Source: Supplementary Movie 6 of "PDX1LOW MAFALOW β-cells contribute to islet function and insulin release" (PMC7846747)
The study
The authors change the balance between β-cells with low and high levels of the transcription factors PDX1 and MAFA in isolated islets, and test what this does to islet function. One approach is chemogenetic: Ins1Cre mice carry hM4Di, a designer receptor that acts through the Gi pathway, in β-cells only, so that a drug (CNO) can be used to interfere with their electrical activity.

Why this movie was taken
It shows a mouse islet with the receptor (hM4Di+/-) in 11 mM glucose; Movie 5 is the control without it (hM4Di-/-). In this part of the study islets had 48 h of CNO; the movie's own caption does not give the drug timing. Greyscale brightness reports calcium, probably with the dye Fluo8 (not stated for this movie). Single panel, one islet, with part of another bright object at the upper right edge. No clock or scale bar; playback 70 frames per second. Fast recordings elsewhere in the paper were at 20 Hz; the rate here is not stated. About half the frames are repeats.

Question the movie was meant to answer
How is calcium activity in glucose distributed across the islet's cells over time, and how do the cells' signals relate to one another?

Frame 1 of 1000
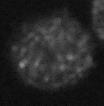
This is an intact mouse islet, a ball of endocrine cells that is mostly β-cells, with α- and δ-cells mainly toward its rim. In a β-cell, glucose metabolism raises ATP, which closes K-ATP channels; the membrane depolarises, voltage-gated calcium channels open, and the calcium that enters triggers insulin release. Connexin36 gap junctions pass the depolarisation between β-cells, so in healthy mouse islets 11 mM glucose usually drives calcium oscillations that rise and fall together or sweep across as waves. Here the β-cells carry hM4Di, whose Gi signalling, when CNO is present, should lower cAMP and dampen excitability. The movie tests whether the islet's cells still fire as a coupled population after this interference.

At this moment most of the islet shows a low, fairly even calcium signal, while a few scattered cells, one at the margin and several in the lower half, stand well above it. The islet is therefore not caught in a shared calcium peak. The bright cells may be firing alone, but they could equally be non-β-cells, damaged cells with high resting calcium, or cells that took up more dye; only change over time can separate these. The object at the edge is probably a neighbouring islet.

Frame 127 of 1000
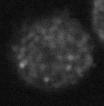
Individual cells are raising and lowering their calcium on separate schedules, while most of the islet stays low with no shared rise. A cell right of centre starts high, falls from about frame 28 to the level of its surroundings and rises again by 90 to 100. As it falls, a pair of cells in the lower left brightens, holds for some 70 frames and fades, and two small groups higher in the islet brighten briefly, around frames 60 and 75. Below the right-of-centre cell, one bright cell switches off near frame 45, while its immediate neighbour fires short pulses about every 15 to 30 frames, before and after that switch. A cell close to the centre also pulses alone, near frames 37, 65 and 123. None of these signals continues outward as a wave.

This reversibility rules out heavy dye loading or damage as the main explanation for these cells, but the marginal cell, bright throughout, could still be either. The cell near the lower rim rises early and stays high.

If these are β-cells, their depolarisation is not recruiting the neighbours, as expected with weak coupling or damped excitability. They could also be α- or δ-cells; some δ-cells have little gap-junction contact with β-cells and fire independently of them (PMC13423930).

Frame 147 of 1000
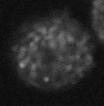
A large group of cells is now raising calcium almost together, the first shared rise in this movie. The left flank moves first, climbing from about frame 130 while the rest of the islet stays low. The upper cells follow together from about frame 141, first the group above the centre and within some 2 to 4 frames the upper-left cells, along with the upper part of the left arc; a few cells in the lower left start at about the same time. The centre and much of the lower half lag or stay low. The marginal and lower-rim cells and the neighbouring islet hardly change, which argues against a focus or illumination shift.

Such a broad, near-simultaneous rise most likely comes from β-cells depolarising together through gap junctions, so coupling is not lost, and my earlier weak-coupling reading now looks less likely than β-cells waiting between oscillations. The flank's lead could mean it helped trigger the rest, or only that it reached threshold sooner. The right-of-centre cell faded before the rise and remains low during it, and the pulsing cell below it keeps its own beat, so both run on their own schedules, perhaps as α- or δ-cells. Whether the rise will spread to the rest of the islet, or hM4Di signalling limits it, is still open.

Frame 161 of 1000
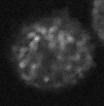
The shared rise is still building and is uneven: most upper cells keep climbing, and few have yet reached a plateau. In the upper left one cell strengthens steadily from about frame 145 to become the brightest in the islet, while the upper part of the arc has already levelled off. Recruitment also reaches the lower-left rim, where a curved group of cells, low at frame 147, rises from about frame 153. The centre and most of the lower half remain low, and a patch just inside the brightest cell, which gave a short pulse near frame 145, dims again.

Continued calcium entry probably drives the climb, as β-cells keep firing while K-ATP channels stay closed. The late rim group adjoins active cells, so depolarisation may have reached it through gap junctions, but a slower independent response would look similar. The quiet regions could be less excitable, poorly coupled, or simply poorly loaded or out of focus; hM4Di's part cannot be judged without the control.

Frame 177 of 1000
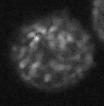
Calcium activity is now reaching part of the lower half as the upper cells finish climbing to a plateau, so recruitment across this islet is staggered. Just below the centre, a band of several cells, low until about frame 164, passes half its rise near 170 to 173 and is clearly raised by 177, some 20 to 25 frames after the upper cells. The cell at its right end peaks around frame 167, then fades into the band's level as its neighbours climb; this is one of its short, repeated pulses. The lower-left group also strengthens and widens, and its inner end fires briefly near frame 171. A cell beside the persistently bright lower-rim cell joins at the same time as the band.

These late responders are therefore loaded with dye and in focus, so poor loading or focus cannot explain why they were quiet at frame 161. They probably reached threshold later, through lower excitability or weaker gap-junction input. The central gap stays low, with no front visibly crossing it from the upper cells, so depolarisation may have spread around it or through cells outside this plane, or the band may have fired independently.

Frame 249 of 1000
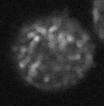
The lower band has now ended its calcium episode while the upper and left-side cells keep their plateau, so this islet is behaving as regional groups. The signal beside the lower-rim cell goes first, half gone by about frame 225, and the band follows by 239, nearly reaching its surroundings by 249. The cell at the band's right end dips near frame 201 and recovers by 213 while the band's middle stays raised, so even adjacent cells are not locked together.

The band started late yet stopped early, so it is not simply a delayed copy of the upper response. Its cells probably repolarised as potassium conductance outweighed a weaker depolarising drive, with too little gap-junction current from the active cells to hold them up. Low excitability, weak coupling or Gi signalling could each contribute.

Meanwhile the plateau has widened: cells toward the right rim climb slowly around frames 175 to 200, a cell further in pulses near 205 and 243, and its inner neighbour, silent through the whole shared rise, switches on by 249. Part of the centre rises weakly from about 230, as the band shuts off, but stays far below the upper cells. In the neighbouring islet one cell has been rising slowly since about frame 175.

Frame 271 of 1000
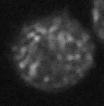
The upper cells' shared plateau is beginning to sag, while cells right of centre fire on their own schedule. The brightest upper-left cell holds until about frame 264, then dims modestly, and the slanted cell and the column of cells near the top of the islet fade more gradually. None has returned to its surroundings, and the lower-left group stays active. Rising potassium conductance or partial calcium-channel inactivation could be trimming calcium entry. Bleaching alone would not explain it, since other cells brighten over the same interval.

Right of centre, two adjacent cells vary separately: the inner one strengthens around frame 256 while the outer one is dim, the inner one weakens slightly near frame 260, and both are raised by 267 to 271. A cell nearer the centre gives another of its recurring pulses, peaking near frame 269, as it did at about 157, 191 and 233, so that area is not uniformly silent. The lower band does not refire as a group; only its right-end cell gives a small pulse near 265. These local events look weakly tied to the plateau, but cell type is unknown, so they do not show that β-cells are uncoupled.

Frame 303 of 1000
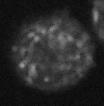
The upper and left-side cells are now losing their calcium plateau together, though incompletely. The sag at frame 271 was not yet the lasting decline, since the upper cells regain signal near frame 282. From there the upper-left cells, the slanted cell and the upper column all fade through frame 303, and the left arc weakens too. The lower-rim, marginal and neighbouring-islet bright cells do not dim with them, so bleaching or lost illumination is unlikely.

This group took roughly 20 to 30 frames to climb at the first rise; over a similar span the brightest cell has now lost a little over half of its elevation. Calcium entry is probably waning as β-cells repolarise, while pumps clear what remains. The shared decline suggests coupling, though similar cell-intrinsic timing could look alike.

Right of centre, the inner cell of the pair fades while the outer still pulses near 293, and the rise nearer the centre proves brief. Below them the band's right-end cell pulses around frame 289, and a cell along the lower rim fires twice, near 275 and 293. As the upper cells fall, the band's middle cells are just beginning to rise, so local firing continues as the plateau declines.

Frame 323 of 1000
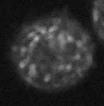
The lower band refires first, and then the upper and left-side cells re-enter an active phase before their calcium has returned to baseline. The band's middle cells pass half their rise near frames 303 to 305 and its right-end cell follows by about 315. The upper-left cells, the upper arc, the slanted cell and the upper column then rise together, all near frames 317 to 321. The band's inner end and the cell beside the lower-rim cell join last, near 321 to 323. A slight focus change may add to the arc's sharpening, but the lower-left cells do not brighten with it.

The band came on some 20 to 25 frames after the upper cells in the first rise, but now its middle leads them by about 15, so the upper cells are not a fixed leader. The near-simultaneous jump of the upper cells again suggests a coupled group; whether the band helped trigger it cannot be told, since the quiet centre lies between them. The rim-side cell keeps time with the band's inner end and not with its middle. Probably β-cells that had only partly repolarised crossed threshold again. A cell near the centre flickers alone around 310 to 320, and the rest of the centre stays low.

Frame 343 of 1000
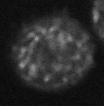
The second active phase is already waning, but the lower band does not switch off as one. Its middle and right-end cells fall from about frame 328, half gone by 335 to 341, while its inner end and the cell beside the lower-rim cell remain raised at 343. The rim-side cell is therefore tied to the band's inner end and not to the whole band. The brightest upper-left cell peaks near frame 326 and is falling fast by 343, and the arc below it weakens over the same frames. The lower-left and marginal cells hold steady, so bleaching is unlikely.

This refiring of the upper cells is shorter than their first episode, probably because potassium conductance is still raised from the first and returns the cells to rest sooner.

Other cells go the opposite way. The outer cell right of centre fades by frame 333 and recovers by 343, and a cell near the lower rim, right of the persistently bright one, lights up from about 336 without its neighbours. Local firing thus continues as the shared activity declines.

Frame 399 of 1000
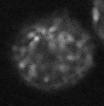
The upper cells are entering a third active phase, and this time it travels. The upper part of the left arc passes half its rise near frame 373, the brightest upper-left cell near 377, the slanted cell and its neighbour near 377 to 381, and the group above the centre only near 383 to 387. That order, over about 14 frames, fits depolarisation passing through gap junctions from the arc toward the centre-top, whereas in the two earlier phases these cells rose nearly together. Meanwhile the left flank and lower arc dim after about frame 390. A slight focus shift may contribute, but these opposite changes argue against it as the whole cause.

The lower band's middle switches on near frame 397, after the upper cells this time, so its timing relative to them varies between phases. Its inner end and the rim-side cell stay low. Partially recovered β-cells probably crossed threshold one after another, while a still-refractory state or weak coupling kept others out.

Brief solitary rises occur near the centre around 362 and left of it around 369, next to the arc just before the arc rises; whether that cell helped start it is a guess. Right of centre, the outer cell pulses alone near 385 and the inner one fires by 399, again out of step.

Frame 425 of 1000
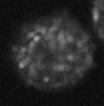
The third active phase is now waning at the top of the islet while the left flank and lower band take over. The slanted cell and upper column slip back after frame 400, though the brightest upper-left cell and the upper arc hold until about 420 and only then begin to fall. The left flank and lower arc, which dimmed around frame 405, recover by about 419, together with the cell beside the persistently bright marginal cell, so the arc becomes continuous because its lower part rejoins an upper part that never switched off. The lower band is already active through its middle cells from about 400; its inner end joins only near 425, widening it toward the centre.

Meanwhile the lower-left group, steady through earlier phases, fades from about frame 397. These opposite changes in adjacent areas argue against bleaching, though a small focus shift may contribute.

The left-flank cells rise and fall almost as one unit, as expected of β-cells joined by strong local coupling, yet their dip and return are not shared by the arc just above them. The centre stays mostly low apart from one cell's recurring pulse near 403.

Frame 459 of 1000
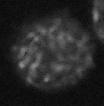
The lower-left group is now firing again while the upper-left arc winds down, so activity in this islet has shifted between neighbouring regions. The group is dim until about frame 442 and passes half its rise near 451; a strand of cells running inward and upward from it follows near 453, its innermost part near 459, and a cell at the lower-left rim near 455. This resembles a small local wave, spreading from the middle of the group inward and perhaps also toward the rim, and it stops short of the quiet centre. β-cells there probably recovered excitability and passed depolarising current to their neighbours through gap junctions, though staggered independent firing could look similar.

The brightest upper-left cell and upper arc continue to fade, as does the cell right of centre. The lower band stays active to 453, then weakens. The cell beside the lower-rim cell joins near 433, some 35 frames after the band's middle but only about 8 after its inner end, and falls with that inner end by 459 to 467. It therefore follows the band's inner end, and is only loosely linked to the rest.

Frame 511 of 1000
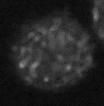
The islet is falling back from group activity to single-cell firing. In the lower-left group, the wave reaches only a little further: around frames 459 to 485 cells between the strand's inner end and the left flank brighten faintly, forming an arch that peaks near 474. That inward part then fades by about 490 to 500, while the strand's outer cells and the marginal bright cell stay high. The inner end therefore joined last and left first, as expected if its β-cells have less drive of their own and depend on current from their neighbours, though this remains a guess. The left-flank cells switch off as a group between about 475 and 500 and are only starting to return by 511, and the upper cells have sunk almost to their level before the first shared rise.

The lower band is nearly quiet by frame 485. Its right-end cell peaks near 477, dims, then fires again by 511 while the inner band and rim-side cell stay low, so it keeps pulsing without them. A cell to the right along the lower rim lights briefly at 501, and single cells near the centre and inside the upper-left arc rise by 511. None visibly recruits neighbours; they may be poorly coupled β-cells, or α- or δ-cells.

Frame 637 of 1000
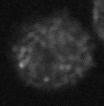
The islet's upper cells now stay low, and activity has passed to small groups in the lower half and on the left that fire and stop on separate schedules. The lower-left strand's base is off by about frame 530, active again from 549 to about 605 and off by 637. The left flank runs roughly opposite, on from about 515 to 550, off until about 600, then on again to 637; a small focus shift may exaggerate this.

In the lower band, the inner end and the cell beside the lower-rim cell fire from about 540 to 585 while the band's middle stays mostly low, and both are quiet by 616. By 637 two other band cells, in the middle and at the right end, have come back without that rim-side cell, so its partner is the inner end. Right of centre, one cell is on from about 567 to 622, with only a brief pulse from its outer neighbour near 571, and it switches off as the band's middle refires.

β-cells within each group probably share depolarising current, while unequal recovery or weak coupling between groups prevents a shared rise. The neighbouring islet's bright cell fades slowly, but the marginal cell does not, so bleaching is not the likely reason for the upper cells' silence.

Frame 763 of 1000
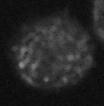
Small groups in the lower half and left side keep firing in turn, while the upper cells stay low and no islet-wide rise returns. The lower-left strand restarts by about frame 652; its inner end fires two short pulses, near 665 and 689, and its base dips near 733 before recovering by 745. The left flank switches off by about 675 and returns near 718. The adjoining arc cell fires twice, around 660 to 680 as the flank fades, and around 730 to 755 with the flank on, so these neighbours are out of step at first but later overlap.

In the lower band, the right-end cell fires alone around 683; the inner end then rises near 689 and the middle near 695, and the right-end cell is again the brightest at about 747. The cell beside the lower-rim cell rises with the inner end at 689 and leaves slightly before it, near 727. Its link is therefore probably with that inner end and not the whole band, which would explain the inconsistent pairing noted earlier.

By 763 the band is nearly quiet, while cells right of centre, on since about 745, and along the lower rim are lit. β-cells probably share current locally but recover at different times; weak coupling or uneven excitability could leave the groups separate, and hM4Di's role remains unproven without the control.

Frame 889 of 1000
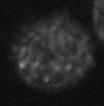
Several separate groups rise within about ten frames of each other, the widest joint onset since the early phases, though it stays weak in the upper islet. A cell at the strand's inner end fires first, near frame 825. The strand's base, the lower-left rim cell, the band's middle and inner end, and the cell beside the lower-rim cell all rise near 831 to 837, and the group above the centre brightens faintly from about 830, fading again by roughly 855. The brightest upper-left cells do not join. This time activity starts inward and reaches the rim later, opposite to the earlier local wave.

Gap-junction current, perhaps through cells outside this plane, could link these onsets, but similar recovery times or chance could too. The endings are not shared: the band's middle falls near 867, the strand's base near 881, and the inner end and rim-side cell near 887 to 893, again as a pair. The left flank, off since about 780, returns near 860.

The band's right-end cell fires alone near 789 and 821, overlaps with the inner cells at 861 and is bright again at 887. The cell along the lower rim to the right pulses near 801 and then stays off. Such independent pulsing fits weak coupling or uneven β-cell excitability, though these could be α- or δ-cells.

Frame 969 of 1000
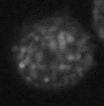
A group of cells just above the islet's centre has raised calcium nearly together, so the upper half is not permanently silent, as its long, almost unbroken quiet since about frame 510 might have suggested. At least three or four neighbours brighten, faintly by frame 956 and clearly by 969, passing half their rise within about 2 frames of each other near 961 to 963, while the slanted cell and upper-left arc stay low. The neighbouring islet is steady, which argues against an illumination change, although focus may add some sharpness. These are probably β-cells regaining excitability and sharing depolarising current locally.

Other groups fire in turn beforehand. The lower band is quiet by 902. On the left, an inner line of cells fires from about 900 to 935, and the strand's base joins around 910 to 930; as the line ends, the brightest upper-left cell gives a small, brief pulse near 932, and one cell above the centre does so near 921. Right of centre, a cell lights by 929, and its outer neighbour pulses from about 945. The band refires by 950, in its middle cells first, with only a short pulse from its right end and none from its inner end or the rim-side cell, so even its leading cell changes. A patch left of centre joins by 969. Local coupling appears to persist without producing an islet-wide rise.

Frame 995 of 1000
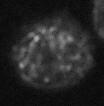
The upper-left cells that dominated the first shared rise are firing again, joining the group above the centre, so the islet ends with its broadest upper activity since the early phases. The recruitment has a direction: after the group above the centre, near 962, the slanted cell passes half its rise near 973, the formerly brightest cell and the upper arc near 977, and the top of the arc near 981. That order runs from the centre-top toward the upper left, opposite to the third phase, and fits depolarisation passing through gap junctions with either end able to start it. The lower arc and left flank were already raised and do not change. Sharper focus may add to the thin lower-left rim signal. The return argues against bleaching or lasting damage as the main reason for these cells' long quiet.

Activity elsewhere remains out of step: the patch left of centre peaks near 977 and fades by 986, the inner cell of the right-hand pair drops while its outer neighbour stays raised, and the band's right-end cell fires at 995. β-cells here probably still share current regionally, but uneven recovery or weak links leave the islet unsynchronised. Whether hM4Di causes this requires the control.

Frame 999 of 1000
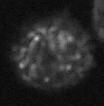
The upper-left cells and the group above the centre are holding their calcium up as the movie ends, so this last regional activity is cut off before its decline can be seen. Their pattern barely changes over these few frames. In the lower band, the right-end cell now stands out more clearly while its inner neighbour does not rise with it. The difference is small, but it fits the separate pulsing seen there throughout.

Across the movie, neighbouring cells repeatedly rise together, but after the early phases no comparably broad activity returns until this late one, which again leaves much of the islet out. Gap junctions probably still share current within groups of β-cells, while uneven excitability or weak links keep the groups on different schedules. The early broad rise shows that wide recruitment is possible, so coupling is not simply absent. The receptor-negative islet of Movie 5 behaves very differently, with nearly all of it rising together about every 76 frames. That contrast fits hM4Di signalling making such recruitment rarer, but it is one islet against one, and the movie itself does not report the cause.

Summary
Glucose metabolism closes K-ATP channels in β-cells, and the resulting depolarisation lets in calcium. Gap junctions share that depolarisation between cells. In this islet, cells first fire singly over low calcium (frames 1 to about 130). The left flank then rises, followed within about 10 frames by the upper cells (from 141), which climb to an uneven plateau by about 175, while the lower band joins late and stops early (170 to 240). By frames 195 to 225 about half of the sampled islet is more than 20% brighter than before, yet some cells stay silent. The plateau falls by 303 and revives at 317 to 333, with the band's middle leading. A third phase spreads from the upper arc toward the centre-top (373 to 387), the left flank and band's inner end join (about 419 to 425), and lower-left firing follows (451 to 459). The upper cells are back near their starting level by about 510 and stay low apart from faint, brief rises until about 956, while small groups in the lower half and left side fire in turn. The upper groups then recover, this time from the centre-top toward the upper left (962 to 981), and are still active at 999. Probably, local β-cell coupling persists while excitability recovers unevenly. Some single firers may be α- or δ-cells.

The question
The movie answers the descriptive question well for this plane. Calcium activity is regional and intermittent. Neighbours often rise together, and the left-flank cells behave as one unit, but different regions start and stop separately, and no rise includes every visible cell. The relation between cells also changes with time: the mean correlation between sites is about 0.06 before the shared rise, 0.47 from 141 to 499, and 0.06 again from 500 to 940. In the receptor-negative islet of Movie 5 it is 0.82 to 0.88 over the same intervals, with 13 whole-islet oscillations about 76 frames apart. No fixed leader appears, because the left flank leads the first rise, the band's middle leads the second, and the upper arc leads the third. The contrast with Movie 5 fits a loss of islet-wide coordination in the receptor-bearing islet, and loss of Cx36 also makes islet networks sparse (PMC10803032). Whether hM4Di signalling acts here through coupling, excitability or cell state cannot be told from one islet of each kind without CNO timing. Cell type and real time remain unknown.

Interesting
First, a few cells keep their own beat throughout, including during the broad plateau. One near the centre pulses 19 times, and the band's right-end cell some 26 times, while the inner cell right of centre switches on only seven times and is silent through much of the plateau. I am confident of the independence, but not of the cell type. Later staining for insulin, glucagon and somatostatin would identify them.

Second, the upper cells recruit one another in either direction: from the arc toward the centre-top at 373 to 387, and back the other way at 962 to 981. They may form a stable coupled group whose starting point depends on which cells recover first. My confidence is moderate, since each spread was seen once. Longer recordings, with and without gap-junction block, could test it.

Third, the cell beside the lower-rim cell follows the band's inner end closely (correlation 0.88), and their signals form one continuous patch, so they are probably direct neighbours that share current, while the band's middle and right end run separately. Volumetric imaging with photostimulation of one cell could test how sharply coupling ends. The marginal cell is bright throughout and the lower-rim cell from about frame 20; they could be non-β-cells, stressed cells or heavily loaded cells.

